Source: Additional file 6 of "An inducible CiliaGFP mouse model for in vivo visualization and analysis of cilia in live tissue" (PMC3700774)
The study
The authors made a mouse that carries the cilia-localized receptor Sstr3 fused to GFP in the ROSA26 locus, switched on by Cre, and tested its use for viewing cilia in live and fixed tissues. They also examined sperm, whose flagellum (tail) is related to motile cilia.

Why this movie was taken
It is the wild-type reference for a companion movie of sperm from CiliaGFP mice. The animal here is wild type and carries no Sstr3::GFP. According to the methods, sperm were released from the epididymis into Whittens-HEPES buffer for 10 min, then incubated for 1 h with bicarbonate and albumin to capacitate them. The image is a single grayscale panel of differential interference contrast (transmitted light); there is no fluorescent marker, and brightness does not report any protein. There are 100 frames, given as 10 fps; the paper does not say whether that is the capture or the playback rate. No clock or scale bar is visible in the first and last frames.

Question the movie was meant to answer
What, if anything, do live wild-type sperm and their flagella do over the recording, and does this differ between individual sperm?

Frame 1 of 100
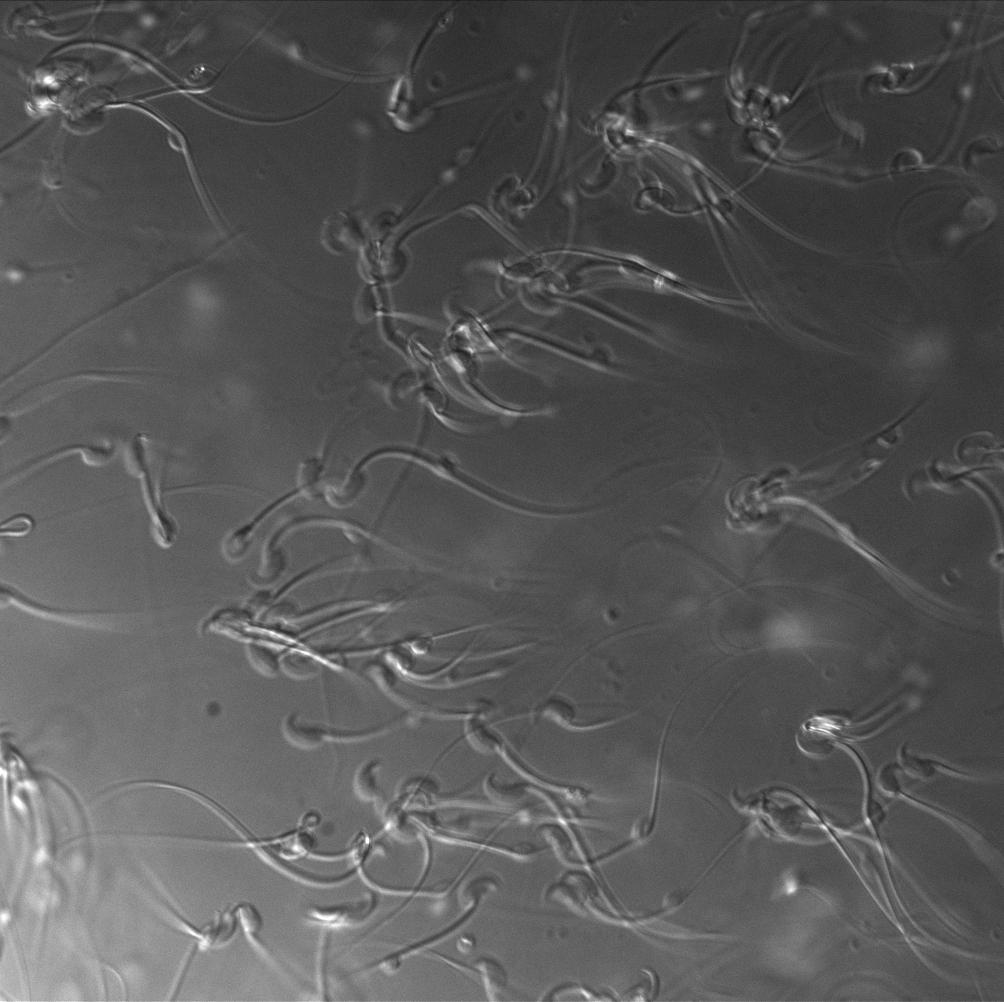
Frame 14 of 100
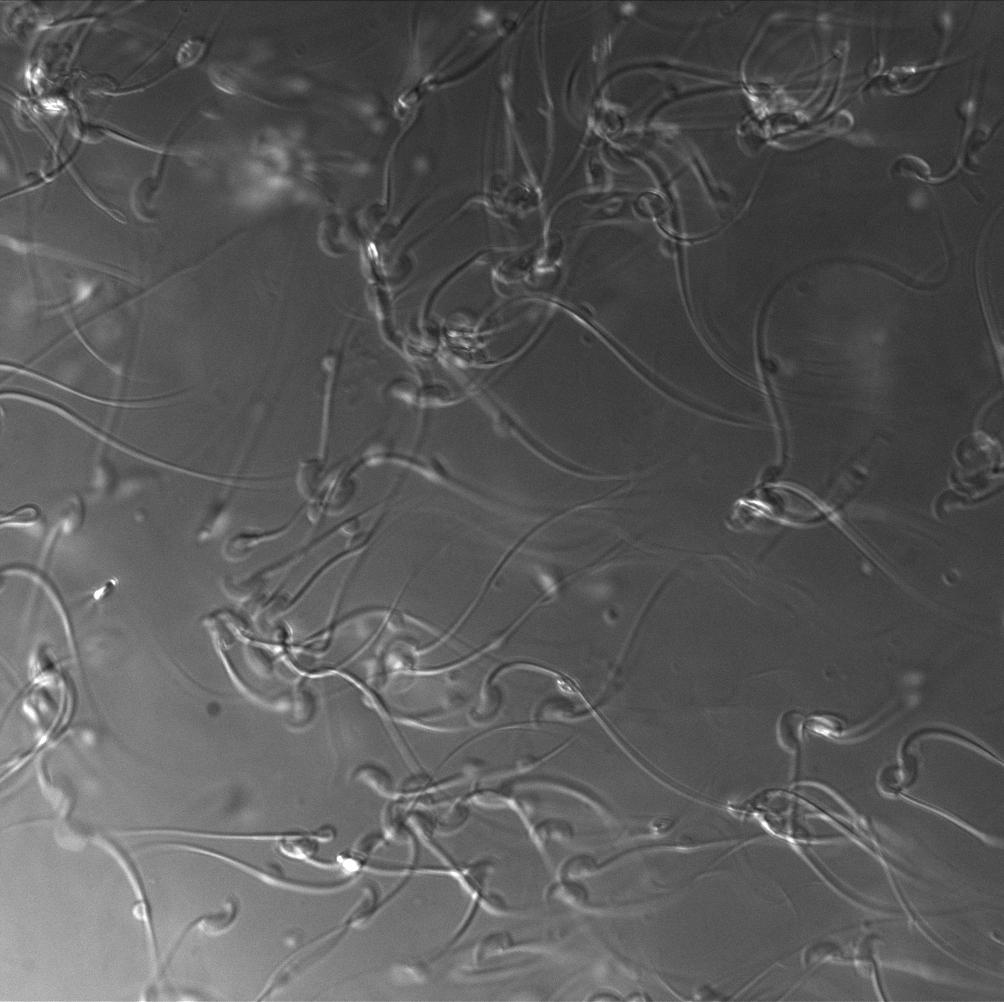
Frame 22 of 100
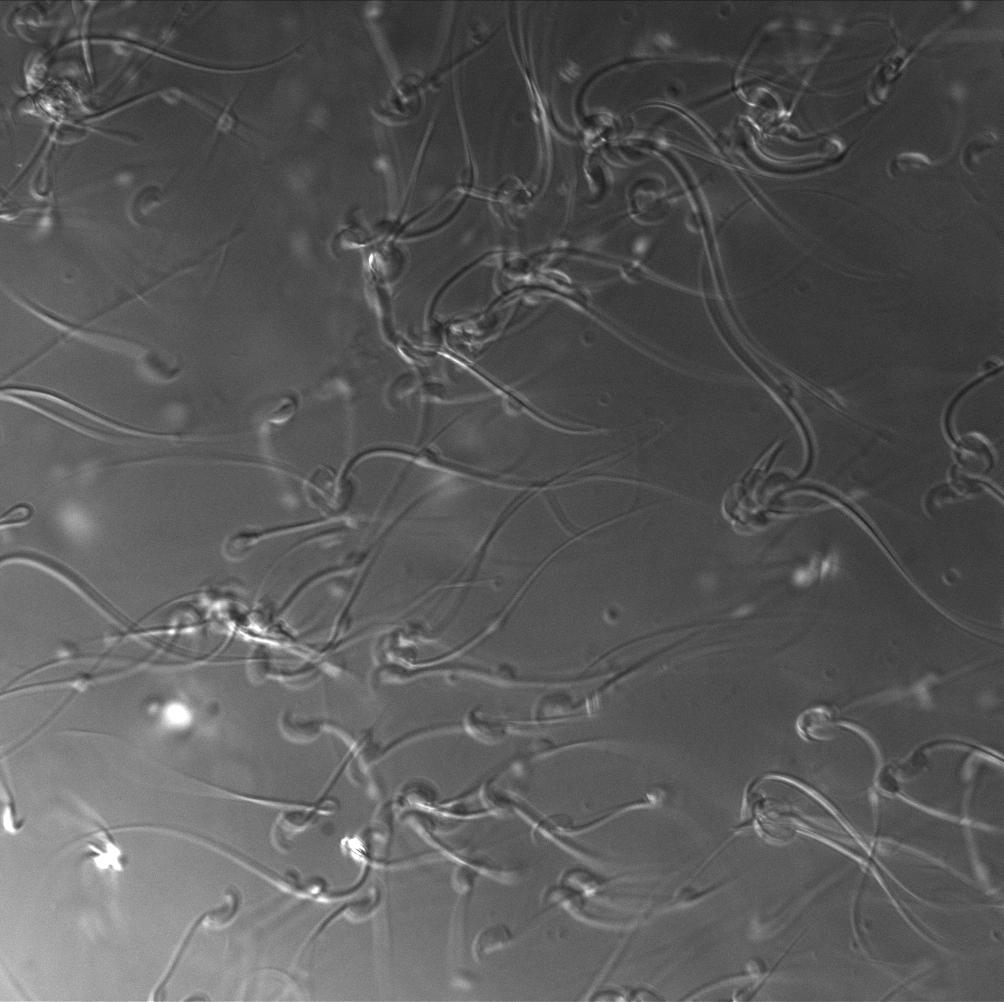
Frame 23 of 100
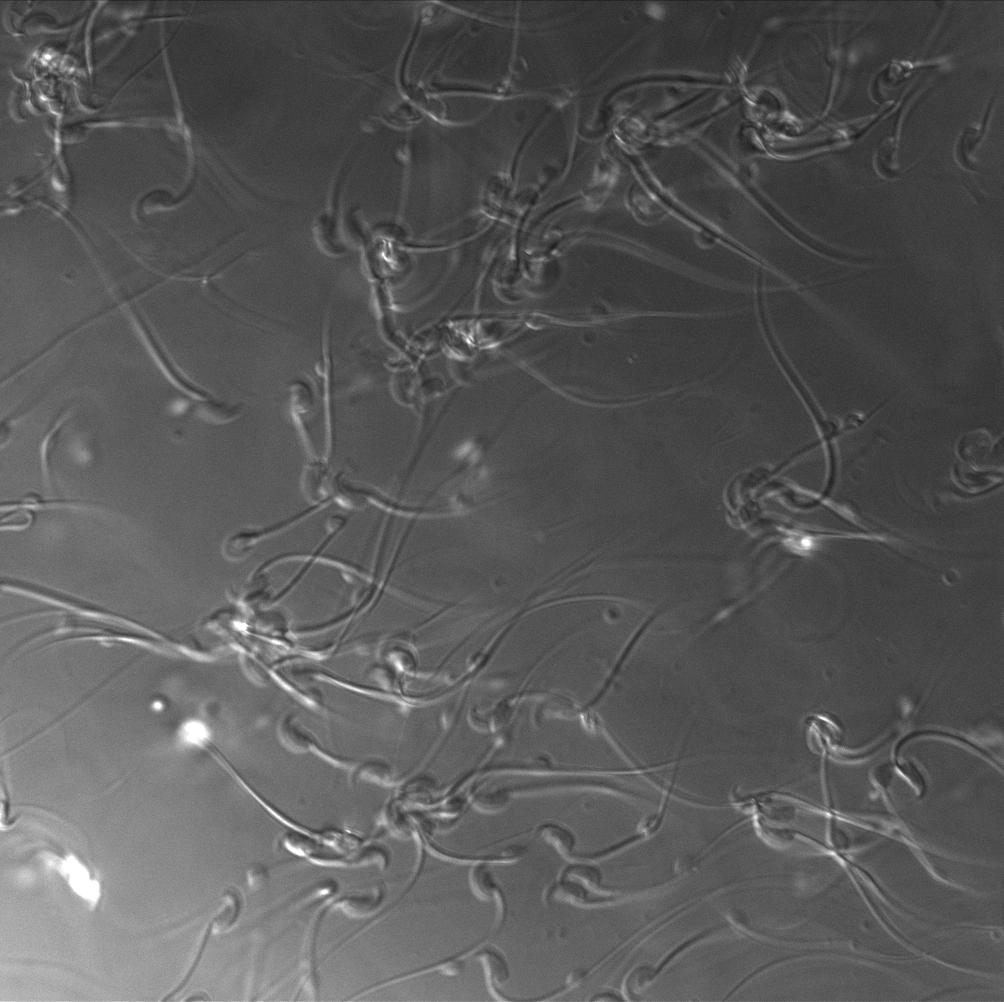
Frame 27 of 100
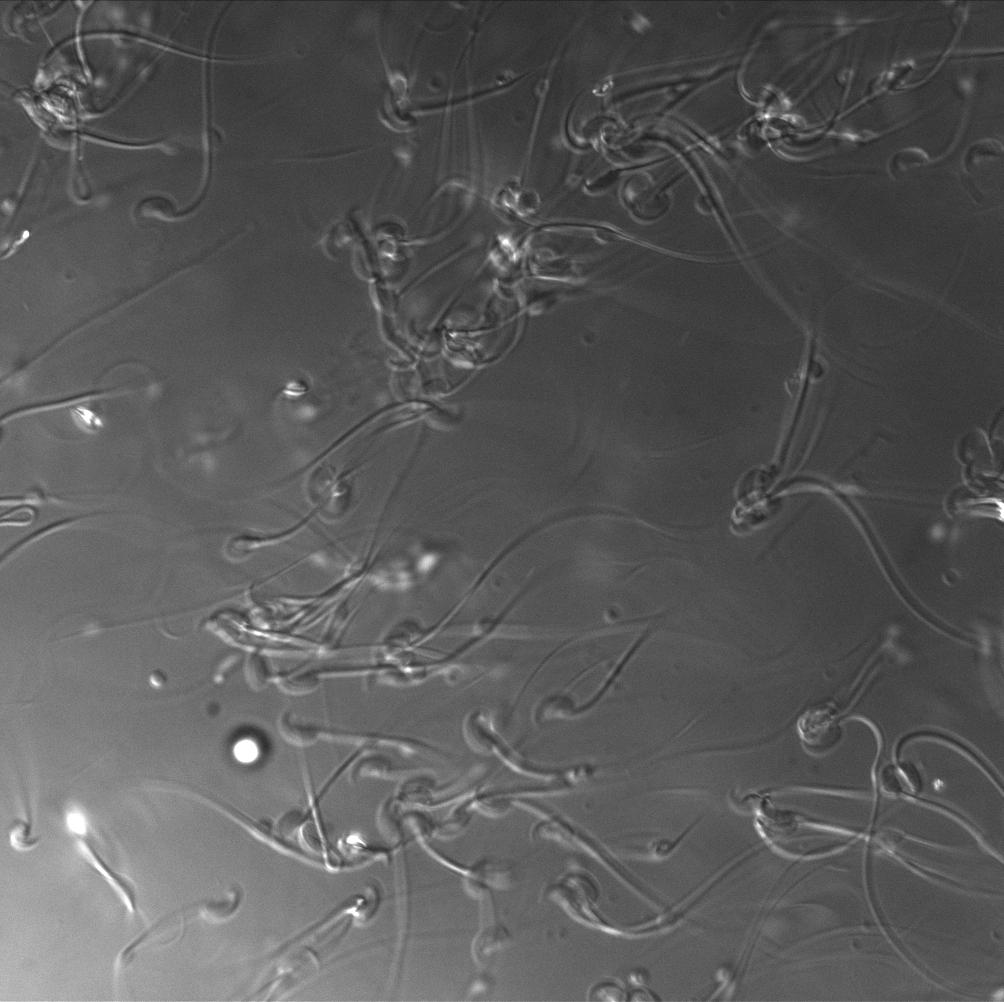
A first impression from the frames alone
The folded sperm probably turned its fold from facing into the group to facing outward before it escaped fold-first. Seen: in frames 1-22 a closed fold with a head beside it points into the lower group, and a tail extends away into open medium. By frames 32-35 a similar fold points down and outward. In 46-60 it points away from the group, with the tail running back into it. It shifts in 77-83 and leaves fold-first in 85-88. The notes describe only the exit. Inference: if this is one cell, its reversed thrust first pressed it into the group, and a slow turn of roughly half a circle changed capture into escape. The direction of thrust relative to the obstacle, rather than a sudden rise in motor activity, may decide whether a cell is held or freed. Identity is least secure in frames 23-31, where tails overlap. Established: hairpin mouse sperm can progress backward.

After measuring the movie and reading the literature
A folded sperm pivots around before swimming free
One wild-type mouse sperm with a sharply folded tail swung its fold from facing a clump of sperm to facing away while its head stayed beside a neighbour's head, and left fold-first only about 50 frames later, so the turn alone did not free it.

The claim that turning outward freed the cell could not be tested beyond one cell, and that cell stayed for 52 frames after turning. What follows is a description of that cell.

The first reader suspected that one folded sperm at the edge of the lower clump turned its fold from inward to outward before leaving. Identity and turn hold up. A single closed loop can be followed from frame 1 to the exit. Where it is hidden, in frames 23-25, its tail swings from up-left toward upright and leads to the same loop pointing down. The fold faced the group in 22 of 22 marked frames up to frame 22 and 6 of 6 in frames 26-31, and faced away in 42 of 43 in frames 32-83. The turn measures 191 degrees, 176-205 with marking noise.

The cell's head lay beside the head of a second sperm, which kept its place throughout. The heads were a median 20-33 px apart until frame 75, 41 px in frames 76-83 and 116 px at frame 84. I infer a head tether; closeness does not prove a bond, and the tail may also have been snagged.

Bend-first travel is plausible. In the CiliaGFP movie one free folded sperm moves 21 px per frame with its fold leading, and hairpin mouse sperm are known to progress backward (PMC9941515). In our cell the evidence is mixed: the tip crept toward the group while facing it, but the outward head drift is not significant after allowing for serial correlation, and in frames 59-70 the head moved back toward the group while the fold faced out.

What timed the release is open. The head gap widened beforehand. Fold swings rose from 5.5-9 px per frame to 18-26, but they were already about 20 px in frames 1-22, so a rise in activity is neither shown nor excluded. In the CiliaGFP movie one swimmer passed stuck sperm uncaught and one held folded cell pointing away stayed held; these are weak tests.

The source paper's text and Figure 7 do not describe the event. Mouse sperm that pivot about a head tether and later detach spontaneously are known (PMC4354980). What remains new is one folded cell doing so in a clump. High-speed recordings of many held hairpins would be needed to learn whether the turn matters.

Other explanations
1. Two different cells: about 0.04. One loop only and a continuous tail sweep argue against; the fold is hidden in 23-25.
2. Thrust direction alone decides capture or escape (first reader): about 0.08. For: the one exit was outward and fold-first. Against: 52 outward frames without exit; outward head drift not significant, with a return in 59-70. In Additional file 7 one fold-first swimmer passes stuck sperm without capture and one held folded cell pointing away from a stuck head stays to frame 100; both are mutant cells in a sparse field, so weak tests.
3. Rise in motor output before release: about 0.2, not excluded. Median tip step between consecutive frames was 20.5 px in 1-10, 19.7 in 11-22, 16.3 in 26-35, 5.5 in 46-60, 9.2 in 61-70, 18.4 in 71-78 and 26.2 in 79-83. The late rise largely returns to the early level, when the cell was held, so it is not specific to release; and 10 fps is too slow to measure beat.
4. Passive turning by neighbouring tails or the bright sphere that drifts in from about frame 23: about 0.25 as cause of the turn; not separable from the cell's own beat.
5. Roll out of plane seen as a flip: about 0.05; downward intermediate angles appear in frames 26-35.

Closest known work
Nearest: PMC4354980 (opened). Mouse sperm tethered by the head to glass or to each other spin about the attachment, can reverse, and detach spontaneously, in a tracked example with little or no change in beat frequency. Same: head tether, pivot, later release. Differs: not folded cells, no clump with the fold first in and then out.
PMC9941515 (passages opened): Odf4-null hairpin sperm have an immotile midpiece and motile principal piece and progress backward; 6.3% of control sperm after mating were hairpins. Same: shape and bend-first travel. Differs: no clump, pivot or release.
PMC5134015 (passages opened): model sperm rotate by half a head turn on a partly broken adhesion; bond strength and waveform set escape. Differs: simulation, unfolded sperm at a wall.
PMC10453820 (passages opened): Ttc6-null hairpin sperm, circular swimming.
PMC9019019 (passages opened): hyperactivation frees pig sperm from oviduct glycans.
PMC5680276 (abstract only): head-tethered human sperm rotate about the tether.
Left as new: one example of a folded sperm in a clump making the half turn before leaving.

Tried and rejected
Field drift as the cause: rejected. Identity swap: checked again at higher zoom in the hidden frames, not supported. Marking noise and choice of group centre: the turn and the facing counts hold. My first reading that fold swings grew before release: dropped as evidence, since early held frames had swings as large. My first reading that head drift reverses with the fold: weakened, see best explanation. Other folded cells in the main movie: a fold at the left edge points the same way in frames 10, 50 and 90 but its body is out of view; a lone fold-like cell in frames 69-73 is not held; the right-hand clump gave no clear held hairpin. In Additional file 7 a bright shape after frame 64 first looked like a captured swimmer, but the swimmer passed on. Beat frequency: not measurable at 10 fps. Searches gave no paper on folded sperm turning before leaving a clump, within openly licensed papers only.

